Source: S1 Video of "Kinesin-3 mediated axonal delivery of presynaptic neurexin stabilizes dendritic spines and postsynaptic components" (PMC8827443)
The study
The authors use living C. elegans to follow how synapses develop and are maintained between cholinergic motor neurons (presynaptic) and the dendrites of GABAergic DD motor neurons, which bear dendritic spines. They compare pre- and postsynaptic markers over larval development and test the roles of adhesion and transport proteins.

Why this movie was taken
It shows the F-actin marker live in the DD1 dendrite of a wild-type larva about 16 hours after hatching, around the time DD neurons remodel their synapses; a companion movie shows the L4 stage. Green is GFP::UtrCH (GFP fused to the actin-binding domain of utrophin), expressed in DD neurons from the flp-13 promoter, and reports F-actin. Single panel, spinning disk confocal, worm immobilised with muscimol in hydrogel. Printed labels: 'actin 16hrs' and 'CB' (cell body, at right). Z-stacks were taken every 5 min for at least an hour; the file has 20 frames, shown at 3 fps. No clock or scale bar is visible in the frames supplied.

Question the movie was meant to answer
How does the distribution of the F-actin marker in the DD1 dendrite and near the cell body behave over time at this stage?

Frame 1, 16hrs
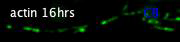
DD1 is a GABAergic motor neuron whose ventral process is changing jobs. From other work, young L1 DD neurons release GABA onto ventral muscle and receive cholinergic input dorsally. Around the L1-L2 transition they reverse this polarity without changing their overall shape, and the ventral neurite becomes a dendrite that later bears spines opposite cholinergic terminals. F-actin would be central to that change, since branched, rapidly turning-over filaments push out protrusions and later scaffold spine heads and receptors. GFP::UtrCH binds existing filaments, so its signal reports where F-actin is concentrated, and the time-lapse tests whether those concentrations are stable or keep forming, moving and dispersing.

At about 16 hours, DD1 already holds its F-actin unevenly. Bright patches and short, elongated stretches alternate with faint segments along the neurite, while the cell body beside the CB label carries a modest signal with two brighter spots. A few short, faint offshoots leave the main line near the cell body; they may be filopodia-like, or parts of a commissure or neighbouring process. The patches are irregular rather than an evenly spaced row of spines, which fits an immature dendrite, although poor resolution could hide small spines. One frame cannot show whether any patch is moving.

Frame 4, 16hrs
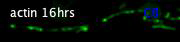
DD1 is redistributing F-actin fastest around its cell body, while the more distal dendrite keeps the same arrangement of patches. Over about 15 minutes (three 5-min steps), the two spots at the cell body give way to one dominant spot, which is briefly linked by signal to the process just below. The bright focus in that process then spreads into a smoother, more even stretch. This could reflect filaments disassembling at one site and reassembling nearby, or actin moving along the process; the sampling is too coarse to tell.

Along the distal dendrite, the patches keep their order and shift together toward the cell body by a little less than one neurite width, so this is probably tissue movement rather than transport of individual actin patches. The neurite beside the cell body hardly shifts along its length, so the worm is bending or the dendrite is sliding locally, not moving as one rigid piece. The faint gap in the proximal dendrite fills with signal only in the last step, as the nearby offshoot fades and changes position. New filaments could do this, but the neurite's path also changes, so tilt or focus is at least as likely.

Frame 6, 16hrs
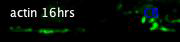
DD1 now changes the F-actin held at its distal sites as well as around its cell body, so the earlier picture of a stable distal pattern does not hold. In the first 5 min the outer pair of patches brightens to nearly twice its signal, while the end cluster nearer the soma falls to about half; their order is intact and the total distal signal changes little. Local filament assembly and disassembly could do this. The proximal neurite fades in the same step, however, so a tilt that favours the outer dendrite is a serious alternative.

By the next step a long, bright stretch occupies the formerly faint segment and the end cluster is dim. The stretch could be newly assembled filaments, but it could also be the brightened pair carried about two neurite widths toward the soma, continuing the earlier drift.

At the cell body, small foci first gather on one side. Larger patches then appear beneath it, one reaching toward the process below, and signal there rises about 2.5-fold, consistent with F-actin building up or coming into focus.

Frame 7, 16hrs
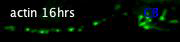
DD1 now holds its dendritic F-actin as separate concentrations: the long distal stretch has given way to several foci joined by weaker signal. Filaments disassembling between sites where they persist or grow could do this, though a flatter focal plane could also resolve clusters that were blurred together. The foci are uneven in size and spacing, so they cannot be called spines.

Signal also returns in the proximal dendrite as a bright focus with a thin tail rising toward the cell body. This makes actin loss there less likely, since tilt may simply have hidden the segment.

Beneath the cell body, the patches form a partial ring about a dark centre. That centre is no wider than the neurite itself, far too small to be the nucleus, so the ring is more likely patches or looped strands lying close together than cortical actin around the nucleus. The bright stretch in the process beneath fades. Much of the neuron shifts distally together, so worm movement explains part of the displacement, but not readily these opposite local changes.

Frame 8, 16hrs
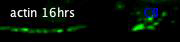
DD1 has again redistributed its F-actin, and neither the separate dendritic foci nor the ring beneath the cell body has lasted. In the distal dendrite, the uneven clusters give way to a more continuous strand with smaller bright points along it, ending proximally in a tapered stretch, and the total signal rises by roughly a quarter. Filaments probably assembled between the former clusters while some clusters dispersed, although a change in focus could also blur neighbours together. Sites that come and go like this look more like labile actin patches than settled spines.

At the cell body, the partial ring breaks into separate patches and the signal there grows by almost half. The strongest becomes a thick, elongated patch below the soma, level with the ventral dendrite. DD1's own neurite had been seen leaving the opposite, upper side of the soma and arching down to the cord, so this patch is not at the dendrite's origin; it may lie in a ventral cord process passing beneath the soma. Signal in the process beyond falls to faint spots. The proximal dendrite is dark again, and its repeated disappearance and return suggests tilt rather than true loss.

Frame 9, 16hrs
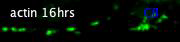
DD1 has gathered its dendritic F-actin back into separate clusters, so the continuous strand was as short-lived as the foci before it. Three bright groups now stand along the distal dendrite with almost dark gaps between them, while the total signal is nearly unchanged. Filaments probably disassembled in the gaps while persisting or growing at the clusters. A bend out of focus could darken a gap, but it would not easily explain bright clusters on both sides of several gaps. Their uneven spacing still does not look like a row of spines.

An isolated patch also appears in the proximal dendrite, which was dark, supporting the view that this segment had not permanently lost its actin.

Beneath the cell body, the elongated patch becomes a broader, lumpy mass with a thin tail running distally at the level of the ventral cord and a narrow strand up toward the soma, while the separate patches beside it fade. This could be actin consolidating in a process under the soma, although some of the shift is probably worm movement.

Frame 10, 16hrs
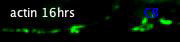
DD1 has moved its F-actin again: filaments now run through the former gaps in the distal dendrite, while the strongest accumulation lies at that stretch's proximal end. The bright, separated groups give way to a chain of dimmer, closely spaced foci, and the end cluster thickens and extends a tapered tip toward the cell body. The outermost part loses more than half its signal as the end cluster more than doubles, yet the distal total barely changes. Actin probably disassembled at some clusters and assembled between them and at the end, or moved along the neurite. The isolated proximal patch has gone; its actin may have joined the end cluster, but the sampling cannot show that, and tilt could hide it.

Beneath the cell body, the lumpy mass divides into a looser group of patches while keeping about the same total signal, so the actin there is being rearranged more than gained or lost. In the process beyond, two weak pieces are replaced by one compact, much brighter rod. Dimming in the distal clusters alongside this brightening argues against simple bleaching, although focus may contribute.

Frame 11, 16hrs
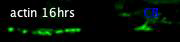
DD1 gains F-actin signal in the middle of its distal dendrite while the end cluster loses some. The chain of dim foci is replaced by a thick, bright central segment holding about twice the signal, with two isolated round foci farther out, while the bulky end cluster loses about a third and flattens into a thin rod without its tapered tip. The distal total rises by nearly a third, so this is more than a shift from one site to the other: filaments probably assembled in the centre, or more of the dendrite came into focus, with actin sliding along the neurite as a further possibility. The round foci are too few, and as yet too brief, to call spines.

Beneath the cell body, the loose patches merge into one compact mass with a strand rising to the soma, so this site seems to alternate between gathered and divided actin rather than steadily consolidating. The bright rod in the process beyond is reduced to a faint forked trace, so its brightening was transient. The neurite next to the soma regains a short bright rod, but the stretch between it and the end cluster stays dark, and abrupt, compression-like edges there mean weak actin could be lost from view.

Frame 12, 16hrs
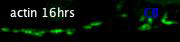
DD1 keeps much of its distal F-actin order over this interval but changes how much F-actin each site holds. The two outer foci, the central segment and the two patches proximal to it can all be plausibly matched, displaced distally. The outer foci dim, the central segment becomes thinner and lumpy, and the neighbouring patch brightens, so filaments probably turn over locally. The soma barely shifts, so the displacement could be body bending or actin sliding along the neurite.

The proximal dendrite regains two staggered, overlapping rods in a stretch that was dark. Assembly is possible, but the end cluster was cut off squarely in the previous frame, so compression probably hid signal there; the earlier loss of its tapered tip should not be read as actin dispersal.

At the cell body, the compact basal mass divides again into patches, while the process beyond brightens into a bent stretch. This supports repeated, reversible redistribution, though focus may contribute.

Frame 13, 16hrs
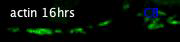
DD1 concentrates F-actin in the central part of its distal dendrite while the neighbouring patch loses it. The central segment becomes thicker and more continuous and may absorb one of the outer foci, whereas the formerly bright patch just proximal to it is reduced to a small, dim focus. Filaments probably assembled in the first site as they disassembled in the second, or actin moved between them. The pair of proximal rods becomes one rod with a faint spot distal to it.

The dendritic clusters, the faint offshoot and the actin mass at the base of the cell body all shift proximally by a broadly similar distance, so this is mostly worm movement. It reverses the previous distal displacement, making actin sliding a less likely cause of that shift.

At the base of the cell body, the patches form a broad, two-lobed mass joined by a thin strand to weaker signal above, another reversal of the earlier division. A faint patch also appears on the far side of the soma, though focus could have revealed it.

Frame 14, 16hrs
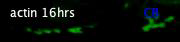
DD1 loses much of the F-actin signal in its distal dendrite over this interval, and its brightest site is now the patch proximal to the centre. The distal total falls by a little under half. The thick central segment loses about two thirds of its signal and breaks into a chain of dimmer foci, while the neighbouring patch goes from ragged to compact but gains only about a third. That gain is far smaller than the central loss, so most of the central actin was not passed to the neighbour: filaments probably disassembled widely while persisting or growing at one site, or much of the dendrite left the focal plane. The offshoot stays in place, but the distal dendrite moved without it earlier, so it cannot rule out sliding or tilt here.

The outermost focus has gone and the proximal rod is replaced by a faint, thin trace lying more distally. Both could be dispersing, but tilt or compression could also hide weak actin.

Beneath the cell body, the two-lobed mass stretches into a bar along the neurite axis with a thicker strand to the soma. The process beyond straightens into one rod almost meeting it, so actin here is again being reshaped rather than steadily accumulated.

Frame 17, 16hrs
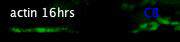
DD1 has spread its dendritic F-actin out again over about 15 minutes: the compact bright patch disperses, and the strongest signal now lies farther out, in a nearly continuous strand. The proximal patch first holds, then shrinks as outer signal grows, and the gaps fill in the last 5-min step. The distal total rises by less than a fifth, so this is mostly a change of place: filaments probably disassembled at the patch and assembled between neighbouring foci, although a change in focus could blur foci together. The distal tip and the tail beneath the cell body both shift distally in the last step, so movement explains some of the displacement, but not the changed brightness order. A bright rod beside the soma and then an isolated focus in the proximal gap each last one frame, too brief to be settled structures.

Beneath the cell body, the bar divides, merges and then opens into a ring around a dark centre. The centre is only about as wide as the neurite and lies below the soma's faint haze, so neighbouring patches or strands in a loop explain it better than cortical actin around the nucleus. The process beyond, recently almost dark, is now bright and apparently branched, perhaps partly because it has come into focus.

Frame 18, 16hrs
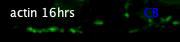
DD1's surroundings at the cell body lose most of their visible F-actin in one 5-min step, while the distal dendrite stays bright but becomes clustered again. The ring is reduced to two or three faint spots and the signal beneath the soma falls by more than four fifths, while the process beyond shrinks to two separate patches. Such a broad loss is more likely a change of focus than complete disassembly. The faint haze of the soma itself remains, so it may be a process beneath the soma, rather than the soma, that has tilted out of view. The nearby offshoot shows a distinct focus at its lower end. It has been visible since the start, so a commissure or neighbouring process is likelier than a short-lived filopodium.

In the distal dendrite, the continuous strand becomes a lumpy stretch with separate foci at its proximal end, while its outermost part is almost dark. The total falls only slightly. The strand's outer end retreats toward the soma while the faint tail near the soma barely shifts, so bending or local sliding probably contributes alongside filament turnover. A compact rod appears in the proximal gap but lies off the dendrite's line, so it may belong to a bent neurite or another process.

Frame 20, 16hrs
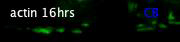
DD1 ends the movie still redistributing F-actin: over about 10 minutes, its distal dendrite fills in and then separates into clusters again, with almost the same total signal throughout. The lumpy stretch first becomes a nearly continuous strand, brightest toward its proximal part. One step later, a thick segment farther out dominates, two smaller patches lie proximal to it, and the outermost dendrite is almost dark. Filaments probably disassembled between sites that kept or gained actin, though sliding along the neurite or a focus change could contribute. The offset rod persists but lies closer to the distal clusters, so it could be a displaced part of the dendrite.

Beneath the cell body, about half the earlier signal returns within one step, which supports a focus change as part of the earlier loss, then separates into two roughly parallel strands. The process beyond goes from a hook to an upright, tapered patch. Similar upright pieces stood there at the start and at about 30 and 55 min, so this is more likely a lasting process moving through focus than a new protrusion.

Across the movie, the dendrite's actin-rich sites hold their order for about 20 min and then repeatedly change shape and brightness without settling into a spine-like row. That suits an immature, labile dendrite, but the change begins as the worm starts to shift more.

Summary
DD1 carries F-actin in its ventral dendrite at an age when, from other work, DD neurons are exchanging presynaptic for postsynaptic roles (PMC6057746). Labile filaments could let such a neurite build and dismantle small domains before spines settle. GFP::UtrCH reports where filaments are concentrated, not how fast they turn over.

Counting 5 min per frame, the movie spans about 95 min. For the first 20 min DD1's distal patches keep their order while drifting together about one neurite width toward the soma. From 25 min the pattern changes at nearly every step, as the specimen also begins to shift more. Distal signal roughly doubles from the start to a peak at 50–55 min, drops by a little under half between 60 and 65 min, then stays level while the actin alternates between clusters (65–75, 85 and 95 min) and a nearly continuous strand (80 min). Signal beneath the soma rises 2.5-fold at 25 min, peaks at 35 min and then declines unevenly. Local assembly and disassembly probably contribute, but bending, tilt, focus and compression also change position and brightness. No regular row of spines appears.

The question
The movie answers partly. F-actin in the DD1 dendrite appears dynamic: patches brighten, dim, merge and separate within 5–10 min, without a consistent direction. The best evidence is where the distal total barely changes while its distribution does: at 15–20 min the outer pair nearly doubles as the end cluster halves, and at 40–45 min the end cluster more than doubles as the outermost part loses over half. The larger change at 60–65 min is mainly a net loss, and the still offshoot is no control for it, because the dendrite slid without it in the first 20 min. Near the cell body, F-actin alternates between patches, compact masses and strands, but these lie at ventral cord level beneath the soma, not where DD1's neurite leaves it, and may belong to a passing process.

The companion L4 actin movie shows clear spine-shaped actin that hardly changes over 70 min, so 16 h actin looks much less stable. That L4 animal also hardly moves, so part of the difference may be mechanical. In a companion membrane movie at 16 h, the soma fades over 30–45 min and returns at 50 min while the neurite outline stays, showing that focus alone can mimic loss. In L4 DD spines, other work finds LifeAct::GFP fluctuating more than cytosolic mCherry (PMC6802951). Five-minute sampling without a second marker cannot separate transport, turnover and focus here.

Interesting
1. Neighbouring dendritic sites sometimes change in opposite directions at nearly constant total signal, most clearly at 15–20 and 40–45 min. They might compete for actin or its nucleators, or pass filaments between them; tilt along the dendrite could imitate this. Confidence is low to moderate. Faster imaging with a membrane marker, plus photoconversion of tagged actin in one patch, would separate exchange from independent turnover.

2. F-actin beneath the soma repeatedly gathers and divides, sometimes with a strand to the soma (50 and 65 min). At L4 a bright bar in the same place is separate from the soma, so this could be a cord process rather than a somatic pool. The brief rings enclose gaps only as wide as a neurite, too small for a nucleus. Confidence is moderate that the pattern changes, low for its identity. Membrane and nuclear markers, then acute Arp2/3 disruption, would help; Arp2/3 is already known to support DD spine density (PMC6802951).

3. The offshoot near the proximal dendrite is visible throughout, and upright pieces recur in the process beyond the soma. Filopodia from DD dendrites retract within minutes (PMC6802951), so commissure segments or neighbouring processes are likelier than exploratory protrusions. Confidence is moderate. Single-cell membrane labelling with fast volumetric imaging would show which cell they belong to.

